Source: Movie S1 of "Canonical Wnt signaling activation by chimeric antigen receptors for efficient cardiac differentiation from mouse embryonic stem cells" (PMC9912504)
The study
The authors built a pair of artificial receptors in which an anti-fluorescein antibody fragment replaces the extracellular domains of LRP6 and FZD8. The intended ligand is fluorescein-conjugated bovine serum albumin (BSA-FL), a cheap substitute for recombinant Wnt3a. They test what this ligand does to Wnt signalling and to differentiation towards heart muscle in mouse embryonic stem (ES) cells carrying the receptors.

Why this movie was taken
It is a functional check on the differentiated cells. Embryoid bodies from the receptor-expressing line ES/scLRP6S/scFZD8L received 1 µg/ml BSA-FL from day 2 to day 3, were moved to a gelatin-coated dish on day 6, and were loaded with the calcium indicator Fluo-8 AM on day 17. Green is Fluo-8 fluorescence, brighter when intracellular calcium rises. Single panel, time-lapse on a Keyence BZ-X710 fluorescence microscope. No untreated control is shown. Frame interval, total duration and scale are not stated, and no clock or scale bar is visible in the frames supplied.

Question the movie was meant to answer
Does intracellular calcium in these differentiated cells change over time, and if so, where and with what pattern?

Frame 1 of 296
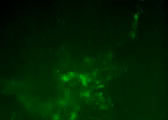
This is the outgrowth of a mouse embryoid body, attached to gelatin and probably a mixture of cell types by day 17. Its cells carry LRP6- and FZD8-based receptors that bind fluorescein, so BSA-FL, with several fluoresceins per molecule, should draw the two together and stabilise β-catenin. The day 2–3 pulse falls around the time when, in other ES cell cultures, Wnt signalling promotes mesoderm, the source of heart muscle. That pulse ended two weeks ago, so the movie tests its lasting outcome rather than acute receptor signalling.

In working cardiomyocytes, each action potential opens L-type calcium channels, the entering calcium releases more through ryanodine receptors, and SERCA and Na⁺/Ca²⁺ exchange then clear it. Gap junctions carry excitation between cells, so coupled muscle should flash repeatedly and nearly together; non-muscle cells more often show slow or isolated rises.

At the start, Fluo-8 is brightest in a patchy central cluster and in a separate narrow strand, while most of the surrounding culture is dim. The diffuse glow beside the cluster is probably thicker, out-of-focus tissue. One frame cannot separate high calcium from greater dye loading or thickness, so this is only a baseline, and neither cardiac identity nor activity is yet shown.

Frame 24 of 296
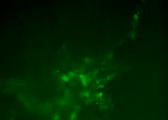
Calcium now appears to rise in a subset of cells on the flank of the cluster facing the separate strand. Fluo-8 stays nearly level through frame 20, then by frame 24 it brightens in one compact spot, in a slender streak at the cluster's outer edge and more faintly along its upper margin. The brightest patches from the start barely change, so their signal more likely reflects dye loading, thickness or steadily high calcium than activity; the distant strand is also steady.

Several separated sites rising within the same few frames suggests shared excitation, probably an action potential passing through gap junctions, with L-type channel entry triggering ryanodine receptor release. An intercellular calcium wave or neuronal firing could look similar, and without a frame interval the speed cannot decide between them. The cells have not yet been seen to recover or repeat, so this single rise does not establish a cardiac rhythm.

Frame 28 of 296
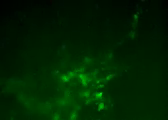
Calcium is still high or rising in the active subset, and more cells have joined. A second compact site, farther along the same flank and only dim at frame 24, brightens abruptly by frame 25 and climbs to its peak by frame 27. The first spot keeps intensifying and fills out into a broader patch, while the streak at the outer edge and the upper margin strengthen with it. A faint patch inward of the two sites and a dim one beyond the upper margin also brighten. None has clearly fallen by frame 28, so release and entry still match or exceed removal by SERCA and Na⁺/Ca²⁺ exchange.

The staggered onsets fit excitation spreading through coupled cells, but also neighbours firing separately; video compression could have sharpened the apparent step at frame 25. The second site looks compact because its cells light up beside a dim extension that keeps its brightness, so this is not evidence of contraction. The distant strand is more telling: it shifts sideways toward the cluster by under a tenth of its width while its Fluo-8 level stays the same. A pull from contracting cells would do this, but a single small shift needs repeating. Recovery and repetition remain the missing evidence for beating.

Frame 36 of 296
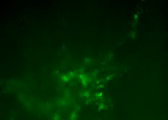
The active cells are now lowering their calcium, so the rise was a reversible transient. Fluo-8 holds near its peak to about frame 30, then declines at all sites within a frame or so of each other. By frame 36 the first spot has shrunk from a broad patch to a narrow streak and the upper margin and outer-edge streak have each lost about a third of their rise, while the second site has lost about half and looks more diffuse. The long-bright patches and the strand's brightness hardly change, which argues against bleaching or a global focus shift.

Removal has therefore overtaken release and entry. In cardiomyocytes this happens as ryanodine receptors close and SERCA and Na⁺/Ca²⁺ exchange clear calcium. At the second site the fall is more gradual than its abrupt rise, as expected when pumping follows rapid release, though non-muscle cells can show this too. Its looser outline is fading of the cells that had lit up. The distant strand, shifted toward the cluster at the peak, has moved about halfway back, as relaxing muscle would allow. The fall is incomplete at every site, and repetition is still needed to show a rhythm.

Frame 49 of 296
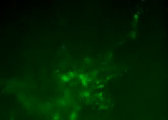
The active cells are bringing their calcium back towards rest, and no new rise interrupts the fall. Fluo-8 at the second site loses its compact bright core by about frame 40, leaving a faint, loose patch. The first spot falls more slowly, dimming clearly by frame 43 and then only slightly to a weak wedge at frame 49, while the outer-edge streak and upper margin also fade. The long-bright patches still hold, so dye loss does not explain the decline.

A fall that slows as it nears baseline is what removal by pumps and exchangers predicts, because SERCA and Na⁺/Ca²⁺ exchange move less calcium as cytosolic levels drop; dye buffering may lengthen the tail. The rise took roughly 6 frames and the decline about 20, an asymmetry typical of cardiomyocyte transients but not unique to them. The distant strand is back in its resting place by about frame 40, before the calcium signal has fully settled. If a contracting group moved it, force ended while some calcium signal remained, as happens when calcium drops below the level that activates myofilaments or the dye's tail outlasts the calcium. One nearly complete cycle is now visible; a second is needed to show rhythm.

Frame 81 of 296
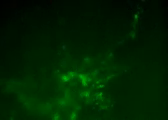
The active cells have rested with low calcium, and a second rise has just begun, so the first transient was followed by a quiet phase rather than by continuous oscillation. Fluo-8 falls only slightly further between frames 49 and about 60, then stays nearly level to frame 79: the first spot remains a weak wedge and the second site a faint, loose patch. Removal and leak are therefore close to balanced. If these are cardiomyocytes, this is diastole: SERCA has refilled the sarcoplasmic reticulum and, in immature ES-derived cells, pacemaker currents and Na⁺/Ca²⁺ exchange can slowly depolarise the membrane towards the next action potential, which this dye would not report directly.

From frame 80 the outer-edge streak, first spot and upper margin brighten together, and by frame 81 the first spot and streak have gained roughly a fifth to a quarter of their first rise. The second site is still at rest. The same cells led before, so this is the start of a second transient, about 58 frames after the first. The long-bright patches and distant strand remain steady.

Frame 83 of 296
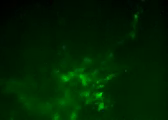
The same cells are now firing a second calcium transient, so the activity repeats. Fluo-8 had begun to lift at the first spot and outer-edge streak by frame 80; it now climbs steeply by frame 82, and the first spot fills out into a broad patch by frame 83. The second site starts about two frames after the first spot, at frame 82, and turns from a loose patch into a compact bright one, while the outer-edge streak and upper margin strengthen too. The long-bright patches stay nearly steady, and the distant strand keeps its brightness but is starting to shift toward the cluster again.

Recruitment of the same subset, in a similar order about 58 frames after the first rise, favours a coupled group driven by a recurring trigger over unrelated flashes. In ES-derived cardiomyocytes that trigger would be spontaneous pacemaking, followed by calcium entry and ryanodine receptor release, though repetitive neuronal firing or smooth muscle remains possible. The strand's repeated movement in the same direction strengthens the case for contraction; the second site's compact look does not, because its dim extension stays as bright as before. One interval cannot yet show a regular rhythm.

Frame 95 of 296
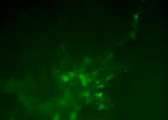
The active cells are clearing calcium from the second transient, so the whole rise-and-recovery cycle is repeating, not just its onset. Fluo-8 stays near its peak at both sites to about frame 89, and both begin to fall at frame 90. By frame 95 the first spot has narrowed to a streak and lost about 40% of its rise, the outer-edge streak nearly half, and the second site about 60%, leaving a faint, loose patch. The long-bright patches hold steady.

About 15 frames after onset, the cells have reached much the same stage as at frame 36 in the first cycle, with the second site again falling faster than the first spot. A similar fall suggests that each site's balance of release, SERCA uptake and Na⁺/Ca²⁺ exchange is stable between cycles. The site difference could also come from dye load or cell number. The distant strand, held toward the cluster through the calcium plateau, has returned to its resting place by frame 93. That second swing without any change in its own brightness is what contraction and relaxation of the active group would produce. A third onset would test regularity.

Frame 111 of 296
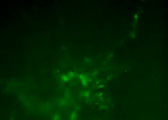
The active cells are completing their second recovery and returning to low resting calcium, so the activity consists of discrete transients separated by rest. Fluo-8 at the first spot drops most between frames 95 and 103, losing its bright core, then fades more slowly to a weak wedge by frame 111, when less than a tenth of the rise remains. The second site is already loose at frame 98 and thins into a faint, spread patch, and the outer-edge streak dims alongside.

About 30 frames after onset, the group looks much as it did at a comparable stage of the first cycle, with the same slowing tail. Calcium removal therefore appears unfatigued, as expected if SERCA and Na⁺/Ca²⁺ exchange restore the same balance each time. The second site looks spread again because its bright cells have faded and left the dim extension beside them. The long-bright patches stay nearly steady and the distant strand stays in its resting place. No third rise has begun, so regularity remains untested.

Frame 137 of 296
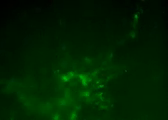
The active cells stay at rest between transients, with calcium low and almost level. Fluo-8 at the first spot fades only slightly from its weak wedge, most of it by about frame 124, while the second site remains a faint, spread patch and the outer-edge streak stays dim. No site brightens through frame 137, so leak into the cytosol and removal are again nearly balanced, as in the earlier quiet phase. The long-bright patches hold their level too.

The distant strand does not move while calcium is low, so its shifts toward the cluster have so far been confined to the transients, as excitation–contraction coupling in the active cells would predict. In cardiomyocytes this pause would allow the sarcoplasmic reticulum to refill and L-type channels and ryanodine receptors to recover, while slow pacemaker depolarisation continues unseen by the dye. The first two onsets were about 58 frames apart, so a regular pacemaker should fire again around frame 138; a much earlier or later rise would suggest irregular triggering.

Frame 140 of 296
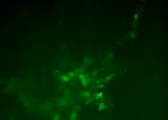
The active cells have fired a third calcium transient when a regular pacemaker predicted, which makes periodic excitation much more likely than irregular triggering. Fluo-8 rises at the first spot, outer-edge streak and upper margin together at frame 138, 58 frames after the second onset and the same as the first interval. The second site stays near rest until it turns from a loose patch into a compact bright block at frame 140.

The other sites again lead the second, this time by about two frames. A repeated order fits excitation spreading through gap junctions from a consistent origin, though slower calcium release at the second site, or compression, could add to the lag. The first spot's trailing strand also looks shorter as calcium rises, which could be contraction or simply a dim strand lost in the glare. The second site's compact shape is its cells lighting up beside an unchanged dim extension. The long-bright patches stay nearly steady, and the distant strand has barely begun to move. Rhythmic, probably cardiac beating is now the best reading, but without a cardiac marker other rhythmic cells remain possible.

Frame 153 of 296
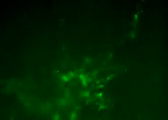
The active cells have passed the third calcium peak and are clearing it, so removal has again overtaken release and entry. Fluo-8 stays high at both sites to frame 146 and starts to fall at both at frame 147. The second site spreads into a loose, faint patch by frames 151–153, while the first spot narrows to a short streak and the outer-edge streak loses about half its rise. The long-bright patches hold steady.

About 15 frames after onset, the cells look much as they did at this stage of both earlier cycles. Such repeatable recovery suggests that SERCA and Na⁺/Ca²⁺ exchange, if these are cardiomyocytes, keep pace with each release. Within the first spot, the broad lower part loses half its rise about five frames before the bright core, even when each is scaled to its own peak. Cells there may clear calcium sooner, or the brightest core may be nearer dye saturation. The distant strand shifts toward the cluster during the plateau and is nearly back by frame 153, the third such swing, so contraction of the active group is now well supported.

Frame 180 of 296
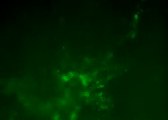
The active cells are completing their third recovery and settling into another quiet phase, so discrete transients separated by rest have now been seen three times. Fluo-8 at the first spot loses its bright core mainly between frames 153 and 162, then changes little as a weak wedge through frame 180. The outer-edge streak fades more gradually, and the second site, already loose, stays faint and spread. This fast-then-slow tail again fits SERCA and Na⁺/Ca²⁺ exchange moving less calcium as its level nears rest.

From about frame 167 the first spot again trails a short strand toward the second site. The distant strand had returned to rest more than ten frames earlier, so this probably shows a dim strand becoming visible beside a fading core rather than relaxation. The long-bright patches remain nearly steady. With both onset intervals at 58 frames, a stable pacemaker should next fire at around frame 196; no early extra rise interrupts this rest.

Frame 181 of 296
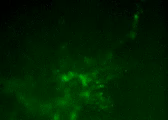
The active cells are still at rest: no site shows a convincing calcium rise between frames 180 and 181. Fluo-8 at the first spot remains a weak wedge with a faint strand trailing toward the second site, and the second site stays dim and spread. The fine texture changes abruptly across the whole field at once, including the long-bright patches and nearly empty background, so this is most likely video re-encoding rather than cell movement or calcium release.

The trailing strand survives this change, though blurred, so it is probably a real structure, but its exact length is weak evidence for relaxation. With calcium leak and removal still roughly balanced, the next transient remains expected at around frame 196.

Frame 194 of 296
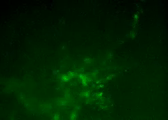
The active cells have begun a fourth calcium transient, so the trigger keeps recurring at nearly the same interval. Fluo-8 stays at resting level through frame 192, then lifts at the outer-edge streak and slightly at the first spot in frame 193. By frame 194 the first spot has grown from a weak wedge into a bright, broader patch, and the streak and upper margin light up with it. Onset comes about 55 frames after the third, slightly ahead of the predicted 196. Intervals of 58, 58 and 55 frames describe a steady rhythm with small beat-to-beat variation rather than a trend.

The second site is still faint and loose, so the first spot, streak and upper margin lead again. A fixed order favours excitation starting nearer those cells and spreading through gap junctions, although slower release at the second site remains possible. The first spot's trailing strand is no longer distinct as calcium rises, but brightening beside it could hide it. The long-bright patches and distant strand stay nearly steady, so the trigger still reaches only this subset.

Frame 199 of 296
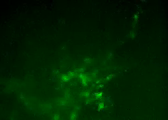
The active cells have carried the fourth transient to its plateau, with the second site recruited again. Its Fluo-8 signal turns from a loose patch into a compact block at frame 195, strengthens at 196 and then barely changes. The first spot broadens and brightens to about frame 197, then levels off. With the first spot already rising by frame 193–194, the lag is only a frame or two, as in earlier cycles. All four onsets therefore share one order, supporting coupled excitation from a consistent origin.

The plateau suggests that release and entry are briefly matched by SERCA and Na⁺/Ca²⁺ exchange, although dye saturation could flatten it. The second site's faint extension toward the outer edge keeps its brightness and is only outshone. The distant strand, however, shifts toward the cluster for a fourth time: its outer side darkens while its mean Fluo-8 level is unchanged. Neither a calcium rise nor scattered glow should darken one side, so the active cells are probably pulling on it as they contract. The long-bright patches remain nearly steady.

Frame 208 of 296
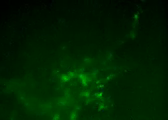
The active cells are now clearing the fourth transient, with calcium removal again overtaking release and entry. Fluo-8 stays near its plateau to about frame 202, and both sites begin to fall around frame 203. By frame 208 the second site is a loose patch, the first spot has narrowed to its bright core and the outer-edge streak has lost about 40% of its rise. About 15 frames after onset, this closely matches the earlier cycles, and the long-bright patches hold steady.

The second site rises last, starts to fall with the first spot and falls faster, so its transient is shorter. Conduction delay alone would shift its whole time course later. A weaker signal is not the reason, since its proportional rate of fall is also higher. Its cells may have briefer action potentials or faster calcium removal. Part of the contrast, though, comes from the first spot's slow bright core, because that spot's lower part falls almost as fast as the second site. The distant strand has swung most of the way back by frame 208, as relaxation after contraction would allow.

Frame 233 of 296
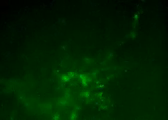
The active cells are completing their fourth recovery and have settled back into rest, so every transient so far has ended in a separate quiet phase. Fluo-8 at the first spot loses its bright core mainly between frames 208 and 216, then fades slowly to a weak wedge by frame 233. The second site is already loose and spread by frame 212, and the outer-edge streak dims until about frame 221. The repeated fast-then-slow fall again fits removal slowing as calcium nears rest, with no sign that clearance is failing over four cycles.

By about frame 221 a faint, beaded strand again links the first spot toward the second site, around 28 frames after onset, close to its timing in the third cycle. The distant strand was nearly back in place by frame 208 and stays there, so mechanical relaxation was probably over long before; a fading core unmasking the beads is the simpler explanation. The long-bright patches hold steady. At intervals of 55–58 frames, the next firing is due around frames 248–251.

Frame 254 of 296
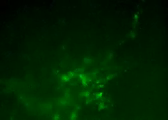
The active cells have fired a fifth calcium transient close to the predicted time, after staying at rest through frame 251. Fluo-8 rises at the first spot, outer-edge streak and upper margin at frame 252, and by frame 254 all are bright, with the first spot at about 70% of its usual rise. The second site stays near rest until frame 254, when it gathers into a compact block at about half its rise. The first spot and its companions therefore lead by about two frames, as before. The interval from the fourth onset is about 59 frames, so the slightly early fourth beat did not start an acceleration: the trigger is steady, as expected of a spontaneous pacemaker.

The small beads between the two sites become hard to see, but they keep their brightness and are outshone by the rising signal beside them; the dark gap above the first spot narrows because that spot's glow spreads. Neither is evidence of movement, and the distant strand has barely shifted yet. The main long-bright patches remain nearly steady. Rhythmic beating is now well supported; cardiac identity still lacks a marker.

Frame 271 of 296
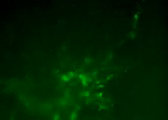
The active cells have completed the fifth calcium rise and are now clearing it, so the full cycle has kept the same form. Both sites reach their peak by about frame 257, the second site having further to climb after frame 254 than the first spot. Both stay high to about frame 261. The second site then dims by frame 263 and is loose by 268–271, while the first spot narrows to a small core and the outer-edge streak and upper margin fade. The long-bright patches hold steady.

The second site again rises later and falls faster, so its shorter transient is probably a stable property of those cells relative to the first spot's bright core. The distant strand shifts toward the cluster at the plateau and is back in place by about frame 268, the fifth swing in five transients. Movement this consistent, with no change in the strand's own brightness, makes mechanical pulling by contracting cells the best explanation. At 55–59 frames per cycle, the next firing is due after the movie ends.

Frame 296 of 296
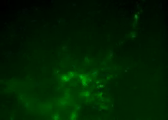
The active cells finish their fifth recovery and rest at low calcium as the movie ends. Fluo-8 at the first spot loses its bright core mainly between frames 271 and 283, then fades slowly to a weak wedge; the outer-edge streak dims over much the same period, and the second site stays loose and faint. The fast-then-slow fall again fits removal slowing near rest, probably by SERCA and Na⁺/Ca²⁺ exchange. No sixth rise appears, as expected, and the long-bright patches and distant strand hold steady.

Calcium therefore does change over time: one subset fires five discrete transients 55–59 frames apart, with the first spot, outer-edge streak and upper margin ahead of the second site each time, while the rest stays nearly steady. Together with the small shift of the distant strand at every transient, this favours a coupled, spontaneously beating muscle group, probably cardiomyocytes. Without a frame interval, cardiac marker or untreated control, the movie cannot give the beating rate, prove cardiac identity or show that BSA-FL caused it.

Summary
This day-17 embryoid-body outgrowth contains a small group of cells that repeatedly raises and clears cytosolic calcium. Fluo-8 rises began at about frames 22, 80, 138, 193 and 252, 55–59 frames apart (mean 57.5). Each rise took about 4–7 frames, held for several more, then fell quickly and later slowly over about 20 frames to rest. The first spot, outer-edge streak and upper margin led every time; the second site followed one or two frames later and fell faster.

This pattern fits spontaneous pacemaking, with excitation probably spreading through gap junctions. In cardiomyocytes, L-type channel entry triggers ryanodine receptor release, SERCA and Na⁺/Ca²⁺ exchange clear the calcium, and myofilaments contract while it is high. In mouse ES-derived ventricular cardiomyocytes, spontaneous beating needs L-type channels and Na⁺/Ca²⁺ exchange, and ryanodine receptor release modulates it (PMC6042741). The distant strand shifts toward the cluster by under a tenth of its width at each transient and then returns, without changing brightness, as expected if the active group contracts and pulls on it. The second site's compact look is its cells lighting up, not evidence of shortening. The long-bright patches stayed nearly steady, so bleaching or a global focus change does not explain the transients.

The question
The movie clearly answers whether, where and with what pattern calcium changes. Calcium changes in one subset on the flank of the cluster facing the distant strand, including the outer-edge streak and upper margin, with weaker rises in a patch inward of the two bright sites and one beyond the upper margin; elsewhere it is nearly steady. The pattern is five discrete, nearly periodic transients. Frames 24–28, 80–83, 138–140, 193–199 and 252–257 show the rises; frames 49, 111, 180, 233 and 296 show recovery or rest.

Cardiac differentiation is only partly supported: rhythm and probable contraction favour cardiomyocytes, but no marker excludes other rhythmic muscle. The beating rate cannot be calculated without a frame interval, and any effect of BSA-FL cannot be judged without an untreated control.

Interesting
The strand, far from the active cells, moves with every transient. Confidence that it moves is high, because the shift recurs in all five cycles and is absent between them; that it is pulled by contraction is likely but indirect. Bright-field imaging and a myosin inhibitor such as blebbistatin could test this.

The second site rises later but falls faster than the first spot (time constant about 6 against 8–10 frames). Its cells may have shorter action potentials or faster calcium removal, perhaps reflecting different subtype or maturity. Confidence is moderate: weaker signal does not explain a faster proportional fall, but the first spot's lower part falls almost as fast as the second site, and its slow bright core could reflect dye saturation. Ratiometric calcium and voltage imaging, followed by staining of the same cells, could test this.

The first spot, outer-edge streak and upper margin lead, suggesting a stable pacemaker. Its position is uncertain, because these sites rise together within the time resolution and the origin may lie outside the field. Faster imaging, gap-junction block, HCN4 staining and local ablation could test this.

Only a subset fires, although the whole line was made to carry the receptors. Uneven response to the pulse, uncoupled muscle or ordinary mixed differentiation could explain this. I am confident of the restriction but not its cause. A Wnt reporter with lineage tracing, untreated controls, and troponin T and connexin 43 staining could separate these.

